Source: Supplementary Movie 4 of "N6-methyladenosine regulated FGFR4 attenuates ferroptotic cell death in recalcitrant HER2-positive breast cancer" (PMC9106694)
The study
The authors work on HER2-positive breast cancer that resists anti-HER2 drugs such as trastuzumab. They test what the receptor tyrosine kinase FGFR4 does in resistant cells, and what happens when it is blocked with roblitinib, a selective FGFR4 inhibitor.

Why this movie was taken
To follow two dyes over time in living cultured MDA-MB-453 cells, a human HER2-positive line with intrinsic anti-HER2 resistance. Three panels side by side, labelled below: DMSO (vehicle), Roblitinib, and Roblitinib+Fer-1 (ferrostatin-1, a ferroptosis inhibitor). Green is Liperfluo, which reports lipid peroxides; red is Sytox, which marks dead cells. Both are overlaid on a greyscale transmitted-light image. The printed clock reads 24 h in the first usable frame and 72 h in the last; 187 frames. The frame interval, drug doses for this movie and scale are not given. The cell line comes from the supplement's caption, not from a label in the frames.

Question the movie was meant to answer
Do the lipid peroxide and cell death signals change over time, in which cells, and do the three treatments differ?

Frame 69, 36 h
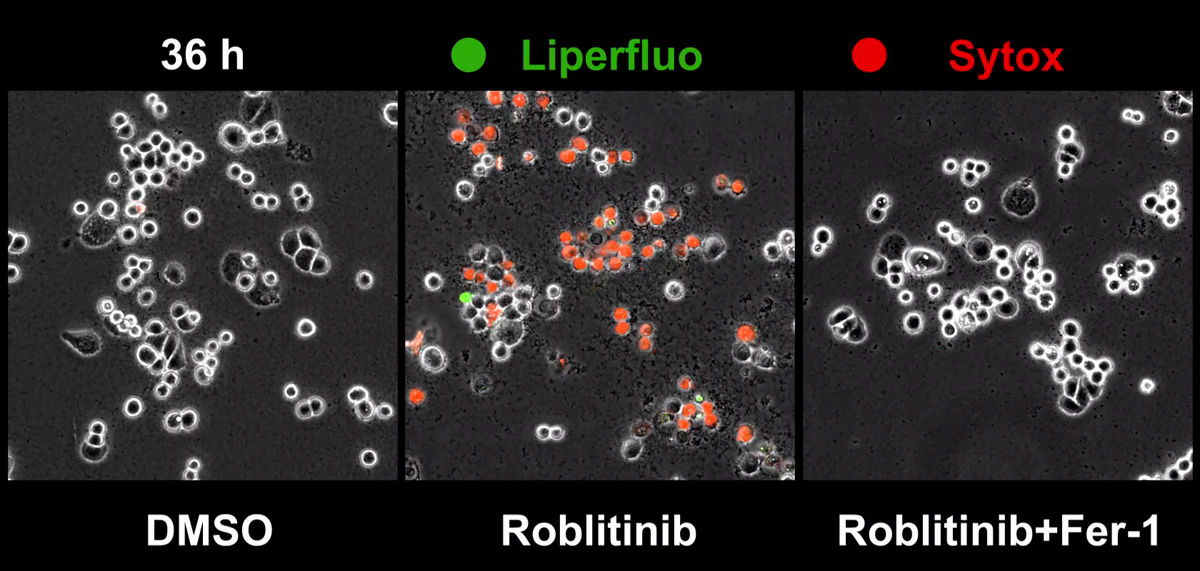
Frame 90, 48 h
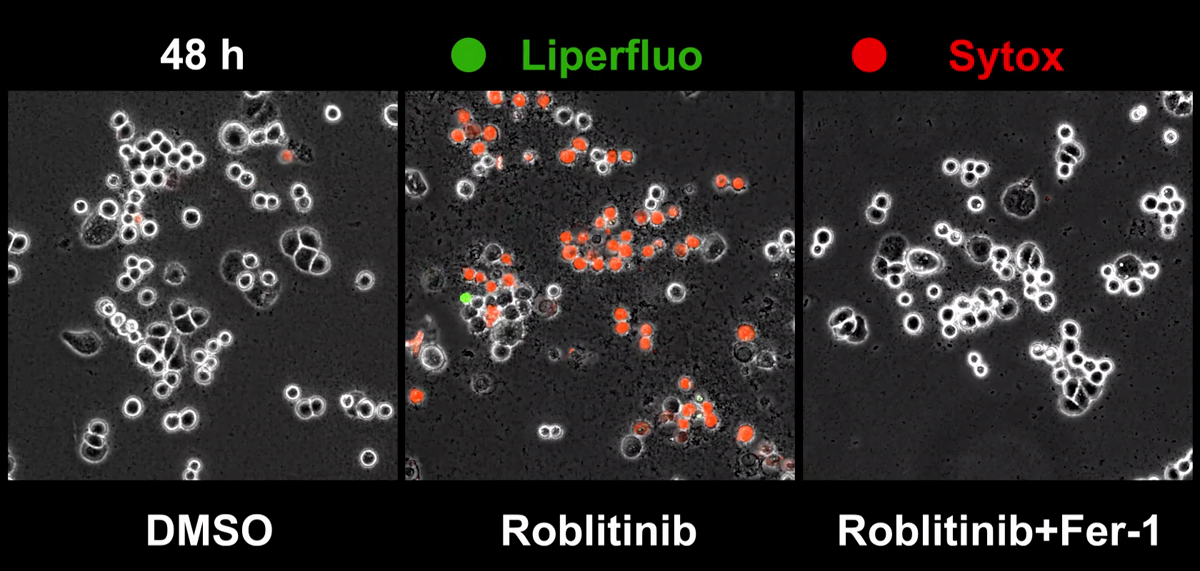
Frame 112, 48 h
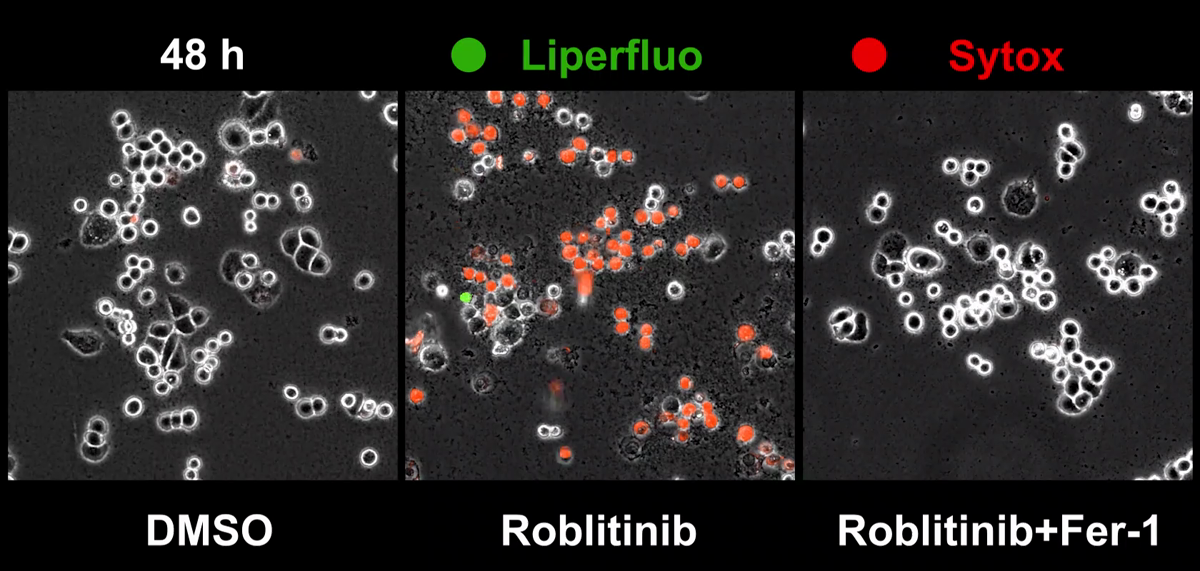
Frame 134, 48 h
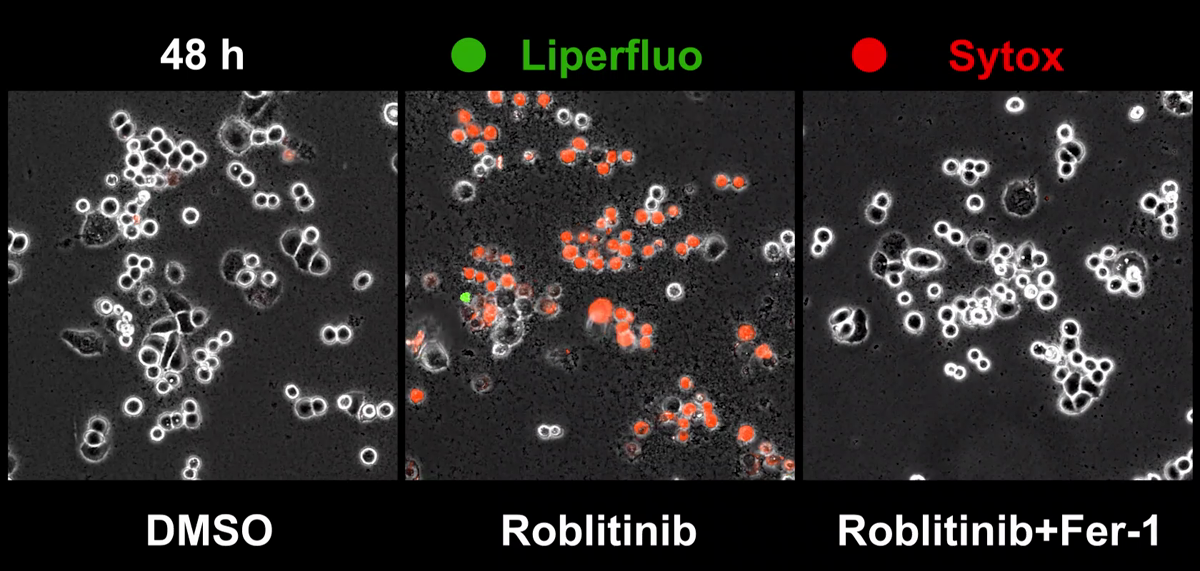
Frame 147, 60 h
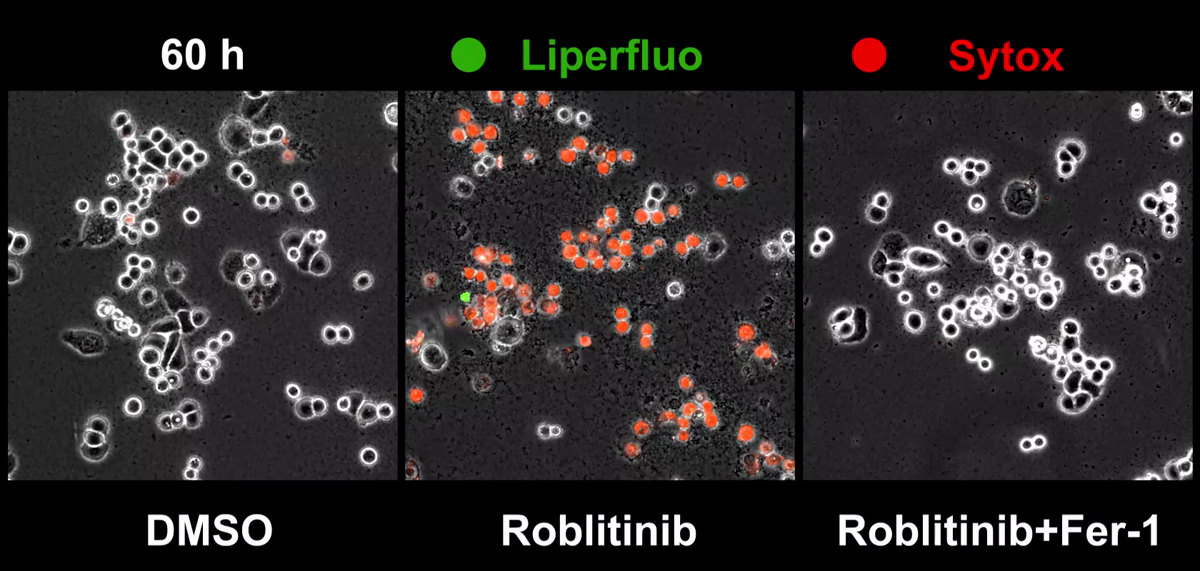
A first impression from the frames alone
A second, slower wave of death runs without a Liperfluo rise, yet is absent with ferrostatin-1. Seen: the first wave (about frames 11-51) passes through strong Liperfluo before Sytox. From about frame 90, attached cells lose their phase-bright halo and then fill with Sytox in place, with no Liperfluo step. Most of the left cluster goes this way around frames 134-165. Attached ferrostatin-1 cells show no matching losses. Known: ferrostatin-1 traps lipid radicals. Inference: late death may still need lipid radicals while the probe is spent or the oxidation is too brief or local to detect. Alternatively, FGFR4 loss may cause a second kind of death that only follows earlier ferroptosis in the dish, so ferrostatin-1 prevents it indirectly by preventing the first wave. The second option would mean the late cells are victims of the corpses rather than of their own peroxidation.

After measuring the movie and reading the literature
Late deaths look dark, probably because dye faded
Drug-treated cancer cells keep dying slowly after a first synchronous burst, and all 13 late deaths that could be timed lack the green lipid-damage signal, but that signal was already vanishing during the first burst, so its absence cannot show how the late cells died.

The test that would settle this, fresh dye on late cells, is not in the movie, so the cause of the missing green is inferred.

In the roblitinib panel cells die in two phases. Of 69 Sytox-positive objects with a clear loss of the phase halo, 56 lose it by frame 45 and 13 after frame 85, mostly in the left cluster, an isolated pair and a few upper cells. The DMSO and ferrostatin-1 fields keep their halos; ferrostatin-1 ends with 0 Sytox objects, roblitinib with 71. Dye-free Movie 2 of the same line shows the same drop, plateau and slow decline. The reader's dating is too generous: many cells reddening at frames 66-112 had lost their halo long before.

All 13 late cells lack green. Yet green was already disappearing within the first phase: 1 of 37 cells was dark when the halo went by frame 21, 1 of 9 at frames 22-26, and 6 of 10 at frames 27-45. The decline holds at fixed starting haze. The green haze itself is gone by frame 21, with or without drug. Movie 3, another line, also loses haze and green while red cells keep appearing. The simplest reading is that the reporter had run out (about 70%). The source paper agrees: its flow cytometry shows Liperfluo positivity rising to 72 h, in cells stained for 1 h and read at once, though the line is not named.

Some results cut the other way. Cells losing their halo at frames 22-45 are both dimmer and slower to take up Sytox, as if truly less oxidised. Late cells are fast again, 12 frames, like the earliest cells (p=0.81) but unlike those just before them (p=0.004). That does not fit a simple weakening of oxidation, and leaves either an exhausted reporter or a different death. One bright green object appears at frame 45. In Movie 3 two late Sytox bodies appear despite ferrostatin-1, so the absence holds only for Movie 4, and the paper itself reports a small caspase component.

Spread from corpses is not excluded; it is known in other cells, where late ferrostatin-1 spares bystanders. Here late victims lay no nearer to corpses than survivors did, in a small hand-made test. What remains new is only the two-phase timing in two fields of one line. How the late cells die is untested.

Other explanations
1. Bystander spread of ferroptosis from corpses (10-15%; compatible with exhaustion). For: published spread; many late deaths within a cluster holding corpses. Against: hand-listed late victims no nearer a corpse at frame 88 than survivors (p=0.32, 17 v 8, weak); an isolated pair about 125 px from the nearest scored corpse also dies. Needed tests (late Fer-1, medium transfer) not possible here.
2. A second death without lipid peroxidation (about 10-15%). For: late lag 12 frames differs from 29-59 in the cells just before them (p=0.004); modest cleaved caspase-3 and slight Z-DEVD-FMK rescue in the paper; late Sytox despite Fer-1 in Movie 3. Against: late cells resemble the earliest (lag p=0.81; swelling, granular ghosts, no fragmentation seen); 0 Sytox objects with Fer-1 in Movie 4.
3. Weaker or briefer real oxidation in later cells (about 10%). For: weak green goes with slow Sytox early on. Against: late cells are fast yet dark.
4. Only slow Sytox entry. True for many onsets at frames 66-112; false for the 13 with clear halo loss at or after frame 88.
5. Slow phase made by dye or light. Against: dye-free Movie 2 has it. Dye or light may still enlarge or synchronise the first burst.

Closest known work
Nearest: PMC11947162 (opened, passages): neighbours of ferroptotic cells oxidise C11-BODIPY and die with a delay, and Fer-1 given after activation greatly reduces bystander death without saving the first cells. Nearly the experiment proposed. Differs: optogenetic GPX4 loss; probe stays responsive in late cells.
PMC8007748 (opened, passages): Liperfluo-positive oxidation and death pass from erastin-treated fibroblasts to untreated neighbours; Liperfluo added 1 h before readout. Differs: recipients were positive, no dark late wave.
PMC11639682 (opened, passages): ferroptotic trigger waves; killing conditioned medium suppressed by antioxidants. Differs: constant-speed front, not a scattered tail.
PMC9106694 (source, opened): same drug, cells, dyes; no single-cell timing or probe-loss discussion found.
Left as new: only the two-phase timing under roblitinib, in two fields of one line. No paper on a Liperfluo-dark late wave was found in the searches, which were few.

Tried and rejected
Sytox-onset histogram as evidence for two waves: misleading, since Sytox can lag halo loss by 75 frames or more; replaced by halo loss. My first statement that late and early lags agree was selective: it left out the 29- and 59-frame bins, now reported. First green-fade measure included the printed title; redone with it masked: pixels green at frame 21 fade 103 to 11 by frame 41, those green at frame 35 fade 86 to 24 by frame 53, so fading is not one strict clock. First haze mask was empty, redone. Automatic new-event counts in Movie 3 missed deaths visible by eye and were not used. Nearest-corpse test is hand-listed and small. The largest-step halo detector can pick early swelling rather than lysis in clusters (e.g. the cell at 193,88), which lengthens some lags.

